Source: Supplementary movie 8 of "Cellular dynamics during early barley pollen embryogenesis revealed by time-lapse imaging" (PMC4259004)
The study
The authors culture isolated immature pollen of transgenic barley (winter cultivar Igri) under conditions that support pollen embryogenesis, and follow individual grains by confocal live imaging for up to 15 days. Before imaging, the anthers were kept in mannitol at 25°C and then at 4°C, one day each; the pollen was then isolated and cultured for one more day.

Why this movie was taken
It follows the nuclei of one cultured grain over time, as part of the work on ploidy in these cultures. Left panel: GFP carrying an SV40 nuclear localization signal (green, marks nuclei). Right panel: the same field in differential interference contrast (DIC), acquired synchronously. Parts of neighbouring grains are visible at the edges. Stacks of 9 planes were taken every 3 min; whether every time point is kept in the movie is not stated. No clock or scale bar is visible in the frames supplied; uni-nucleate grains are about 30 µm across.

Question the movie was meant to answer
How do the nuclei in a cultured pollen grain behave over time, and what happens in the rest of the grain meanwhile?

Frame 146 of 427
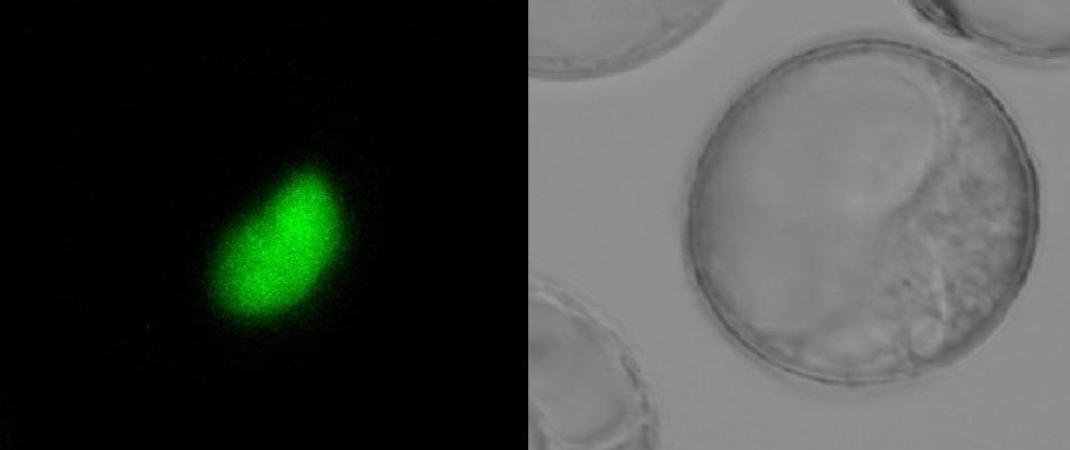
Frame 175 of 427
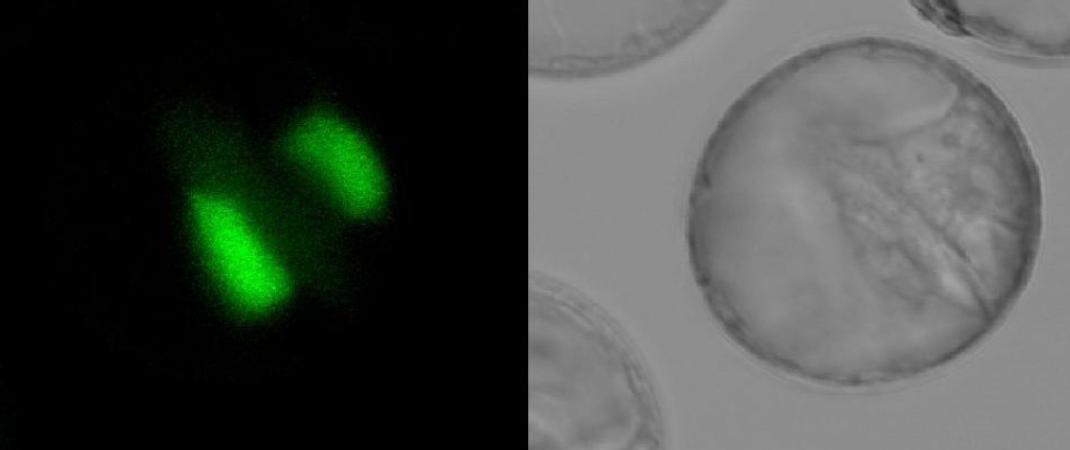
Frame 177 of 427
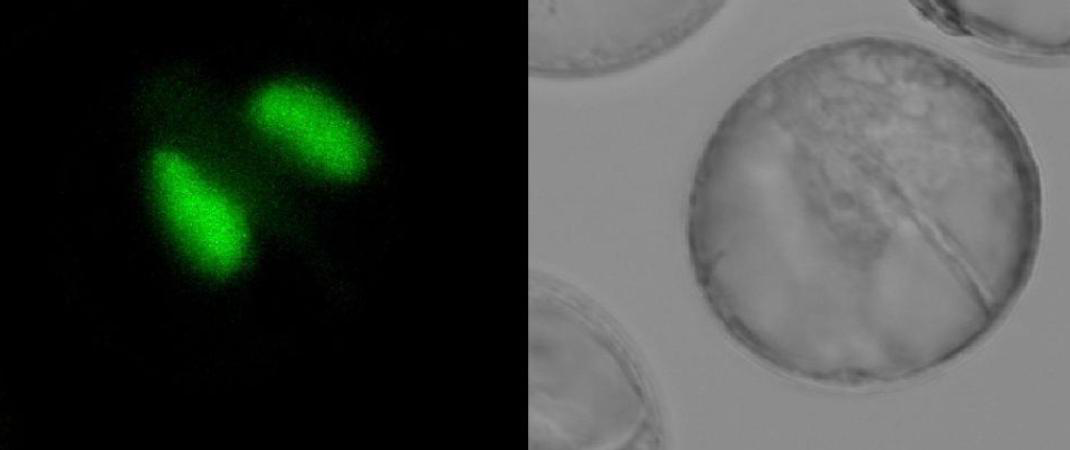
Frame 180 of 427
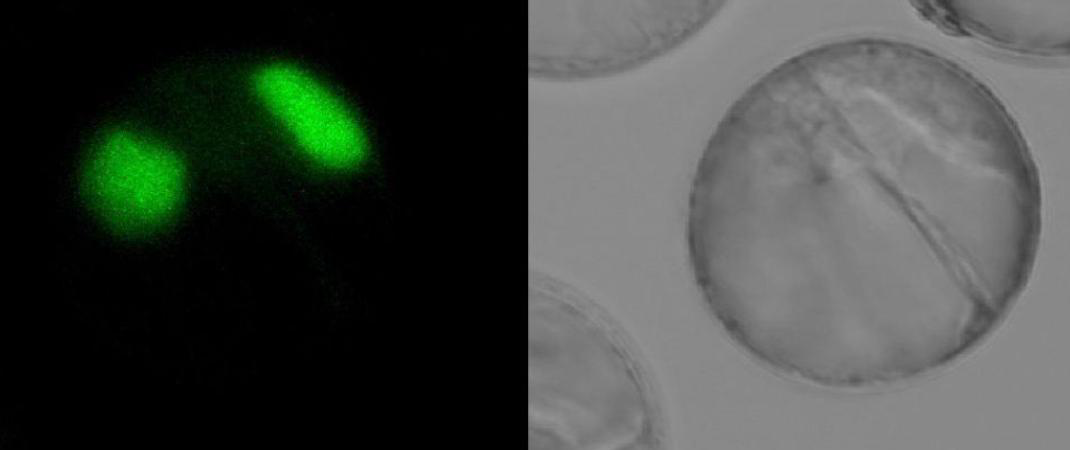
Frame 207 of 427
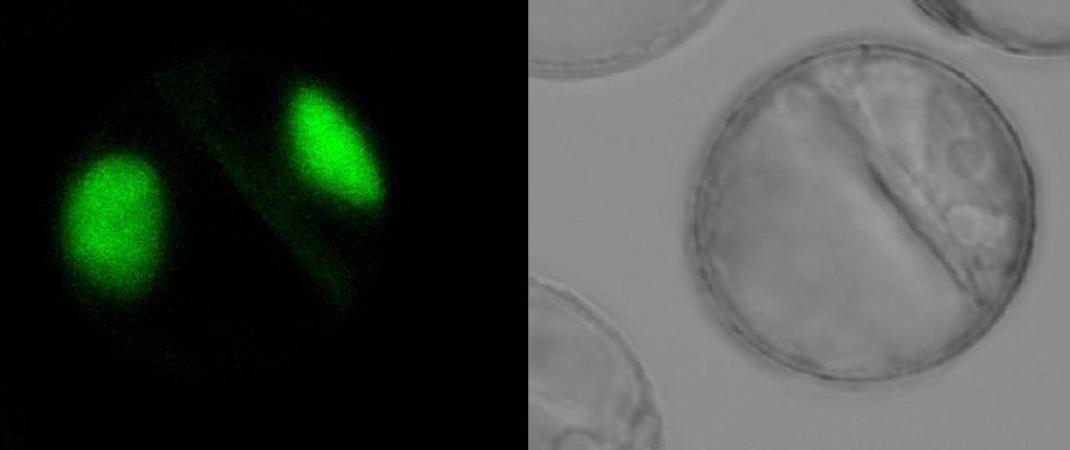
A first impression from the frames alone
Two still-lobed nuclei open together but yield two visible daughters: possible shared spindle. Seen: a notched profile with two lobes (two nuclei per the earlier notes) persists to the last frame before breakdown. NLS-GFP then disperses from both lobes at once, and two elongated parallel nuclei re-form, not four. Inference: two chromosome sets may have joined on one spindle, which would double ploidy without completed interphase fusion. This differs from the usual account, in which nuclei fuse first. A membrane bridge, a late fusion, or daughters hidden in depth remain possible.

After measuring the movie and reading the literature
A merged, peanut-shaped nucleus divides once into two
In one cultured barley pollen grain, two sister nuclei came together into a peanut-shaped body that opened all at once and divided once into two nuclei; the source paper shows this as a fused nucleus dividing, and the movie cannot settle whether fusion was complete beforehand.

What cannot be tested comes first: this file holds no separate planes and no envelope, spindle or chromosome label, so it cannot show whether the two nuclei had fused before mitosis. The event was seen once, in one grain.

The sequence itself is real. After one mitosis the two sister nuclei approach (frames 64-76), overlap in projection, and from about frame 109 form an elongated body in the cytoplasmic cap. It loses its GFP at 166-167, and two parallel plates appear at 170-171. They are about 116 px apart at frame 172, matching 115 px for the earlier mitosis of a round nucleus in this grain. One partition follows, each cell keeps one nucleus, and the next division gives four, so extra daughters were not hiding.

The premise that two nuclei still existed is doubtful. Where two separate nuclei touch (frame 76) the ridge between them is 0.77 of the peak and the neck 0.80 of lobe width; in the later body the ridge is 0.94-0.99 until frame 165 and the neck 0.96-1.00 from frame 124. Both lobes fall to 0.73 and 0.75 of their frame-164 brightness together. In Video 5, 2 of 2 neighbouring pairs break down about a frame apart, though walls may separate them and the frame interval is unknown.

Several measurements go the other way. The ridge is also 0.93-0.97 at frames 5-9, before the first merging is complete, so overlap alone can hide a gap. Dips reach 0.12 at frame 128 and 0.11 at 156, and the ridge falls to 0.89 at 166. The lobes differ in brightness, the body lengthens abruptly at 106-109, and nucleolus-like bodies lie in both lobes. I put prior fusion at 0.65 and a shared spindle without fusion at 0.20.

The source paper shows this grain as Fig. 6: two 2n nuclei adhere and fuse to a 4n nucleus, drawn elongated at 2376 min, then divide into two 4n nuclei. Its TEM includes a constricted nucleus read as fused (Fig. 7G). Its Discussion cites fusion of mitotic nuclei in Datura, so the alternative is an old idea; aligned dual spindles are documented with labels in bovine zygotes.

Verdict: a single division into two is confirmed; whether fusion preceded it cannot be told. All that is left as new is a lobed outline lasting to mitotic entry, about 5.7 h at an inferred 6 min per frame. Interest is low.

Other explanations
1. Two closed nuclei that open together and join on one spindle (first reader): about 0.20. For: the measurements listed against the best explanation, above all the dip at 166 and the two groups of nucleolus-like bodies. Against: wide neck, proportional simultaneous GFP loss. Not excluded.
2. Fusion only in late interphase or prophase, or a narrow membrane bridge: about 0.12. Would look the same here.
3. Each lobe fails to segregate and re-forms as one nucleus with a wall between: about 0.02. For: daughters separate along the lobe axis (44 degrees at 166; 43-47 at 171-172). Against: parallel telophase-like plates, separation equal to a normal mitosis, partition between them.
4. Two spindles with hidden daughters: about 0.01. Two nuclei persist, one per cell, and the next division gives four.

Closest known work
Nearest opened: PMC4259004 (source): same grain and event, read as interphase fusion then mitosis. Left as new: only that the lobed outline lasts to mitotic entry. It cites Sunderland et al. 1974 (not opened) for fusion of mitotic nuclei, the first reader's mechanism in kind.
PMC8563290 (opened at passages): bovine zygotes; two adjacent pronuclei build two spindles that align and look fused at metaphase. Same logic of two sets dividing together without interphase fusion; differs in organism and in having labelled spindles and chromosomes.
PMC8777211 (opened at passages): androgenesis review; mentions spontaneous diploidization through nuclear fusion; nothing on a common spindle in the passages returned.
PMC7544505, PMC9910410 (search openings only): worm and fly cases of separate nuclei or dual spindles in early mitosis.

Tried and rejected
Shallow ridge as proof of one lumen: rejected, because blur hides a flat envelope pair and frames 5-9 give a similar ridge before the first merging is complete. Nuclear area as ploidy readout: not used (tilted, flattened daughters; GFP gain changes). Nucleoli in DIC: suggestive only. Short dispersal (about 4 frames against about 14 in the first mitosis) as a sign of abnormal mitosis: the third is also short (about 267-272). First DIC overlay used a wrong panel offset, redone in a check.

